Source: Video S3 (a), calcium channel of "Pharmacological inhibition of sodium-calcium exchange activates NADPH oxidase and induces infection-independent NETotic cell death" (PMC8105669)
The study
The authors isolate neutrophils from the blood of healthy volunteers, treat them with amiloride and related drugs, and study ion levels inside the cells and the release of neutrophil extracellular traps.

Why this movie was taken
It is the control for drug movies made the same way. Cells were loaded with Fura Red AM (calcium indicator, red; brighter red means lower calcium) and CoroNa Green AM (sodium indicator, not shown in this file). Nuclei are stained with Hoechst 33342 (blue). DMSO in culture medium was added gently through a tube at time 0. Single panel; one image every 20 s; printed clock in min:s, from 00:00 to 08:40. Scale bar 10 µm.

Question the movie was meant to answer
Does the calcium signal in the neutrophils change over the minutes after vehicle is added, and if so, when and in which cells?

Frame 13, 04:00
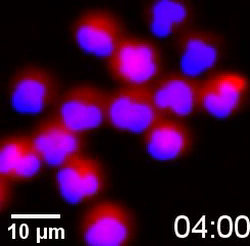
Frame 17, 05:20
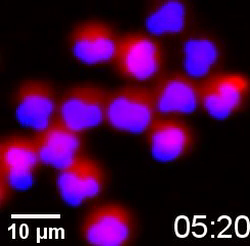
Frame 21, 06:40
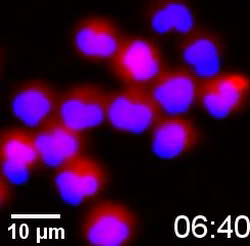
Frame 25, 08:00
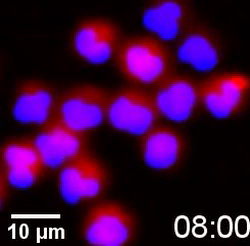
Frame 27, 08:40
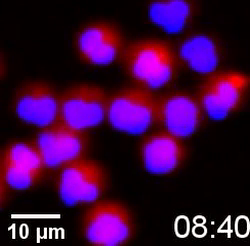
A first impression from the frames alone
Two brief Fura Red dips 80 s apart in one cell, without a matching sodium-dye change. Earlier measurements in the notes put the Fura Red loss at about 12-15% across the whole cell at 06:40 and again at 08:00, with recovery within 20-40 s and CoroNa nearly level. A fading of the cell body is visible at 06:40 and 08:00. A shape or focus change should dim both dyes, so two short calcium rises are the simplest inference. Spontaneous, phospholipase-C-dependent transients are known in adherent mouse neutrophils (PMC11927589). Here the dips appear only late, in one cell, and around the time it starts to move. Each rests on one sampled image, so the true size, duration and interval are unknown. Such pulses in a probable vehicle control would set the background that drug movies must exceed.

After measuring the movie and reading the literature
Two brief calcium-dye dips in one neutrophil
In a control recording, one of 14 human neutrophils twice lost about an eighth of its calcium-dye signal in a single picture 80 seconds apart, which is probably two ordinary brief calcium pulses of a known kind, although a change of cell shape between colour scans is not excluded.

First, what could not be tested: the dual-excitation Fura Red ratio and fast imaging that would identify calcium are not in the published files, and there is no second vehicle movie. So the dips are seen; calcium is inferred.

The dips are real as measurements, in 1 of 14 cells. Fura Red falls from 188 to 159 at 06:40 and from 184 to 157 at 08:00, while CoroNa stays level. They are the only two red residuals below -0.115 in 350 cell-frames, though the next, in a crowded cell, is -0.111. Neighbours on average and background do not follow. Injected 13% dips were recovered in 215 of 325 trials with no false positives in the other 13 cells, so similar dips elsewhere could be missed about a third of the time.

The first reader argued that focus or shape change would dim both dyes. That assumes simultaneous imaging. Red appears to be scanned about 5 s after green: the offset between dyes follows forward movement, and a lysing EIPA cell loses red one frame before green. The 06:40 dip is uneven, shifted, and shrinks to -0.095 over a wide area where CoroNa also falls slightly; the 08:00 dip is even and holds at -0.100 or deeper. Red-only brightenings of one frame also occur, including a large one in an EIPA cell, and these are hard to read as calcium pulses. Against the shape rival, offset between dyes did not predict dips across cells. Ionomycin shows that the dye responds in the right direction. I put two calcium rises at about 60%, with the second dip the cleaner. The movement link is loose: the first dip precedes displacement.

The double event was absent from the EIPA and MIA movies, and EIPA's single-frame candidates did not survive inspection.

The paper does not report pulses. It plots a 20-cell mean with slow control decline and says vehicle cells lacked the drug-type rise; population data in Fig. 2 cannot show pulses. One cell's brief dips do not challenge the sustained drug effect.

The biology, if calcium, is familiar. Unstimulated mouse neutrophils on poly-L-lysine show repeated 24 s transients, unchanged by DMSO and stopped by a phospholipase C inhibitor, and that paper cites early work in spreading human neutrophils. HL60 cells oscillate spontaneously too. What remains is one possible, poorly sampled example. The authors' raw 405/559 nm images would settle it.

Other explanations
1) Shape, height or focus change, or local redistribution, caught only in the red scan: about 28%. For: red-green offset follows forward velocity (0.27 of the interframe step, r = 0.45), implying red is scanned about 5 s after green; a lysing EIPA cell loses red at f25 but green at f26; f21 is shifted and uneven; red-only brightenings exist. Against: offset does not predict ratio dips across cells (r = -0.08; 62 samples with offset >2 px have median residual +0.005; though the deepest of those is f21 itself); it must hit red and miss green twice; f25 is even. 2) Detector, laser or compression noise: about 9%. For: second dip barely exceeds the next outlier. Against: both in one cell, visible by eye, neighbours level. 3) Dye compartment, pH or other dye effect: about 3%; recovery argues against leak or bleaching. 4) Response to DMSO: not supported; 1 of 14 cells, more than 6 min after addition.

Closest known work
Nearest opened: PMC11927589. Mouse neutrophils spreading on poly-L-lysine without chemoattractant: 74% had multiple transients of 24 +/- 3 s at 1.3/min; DMSO did not change frequency; U73122 stopped them. Same: repeated brief unstimulated transients. Differs: mouse, genetic and Fura-2 probes, fast imaging, most cells active. It cites Jaconi 1991, Kruskal 1986 and Petersen 1993 for calcium elevations in spreading and migrating neutrophils (human in Kruskal's title and in its description of Jaconi); those originals were not opened. PMC12354650 (opened): spontaneous PLCgamma2-dependent oscillation in HL60 cells; a cell line. PMC5291781 and PMC6481737 (not opened; abstracts): adhesion-linked calcium signals. Left as new: only that this vehicle movie may contain one such cell.

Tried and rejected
Watershed whole-cell sums, rejected: areas leaked between touching cells (red and green fell together). Combined-centre apertures gave dips in cell c1 that shrank when channels were centred separately. Misaligned or repeated frames, rejected. Global illumination, bleaching or background dip, rejected. Motion between scans as a general cause, not supported but not excluded for f21. EIPA single-frame dips as repeats, rejected by eye. MIA scan found none below -0.074, but clipped cells m1 and m3 are uninformative.

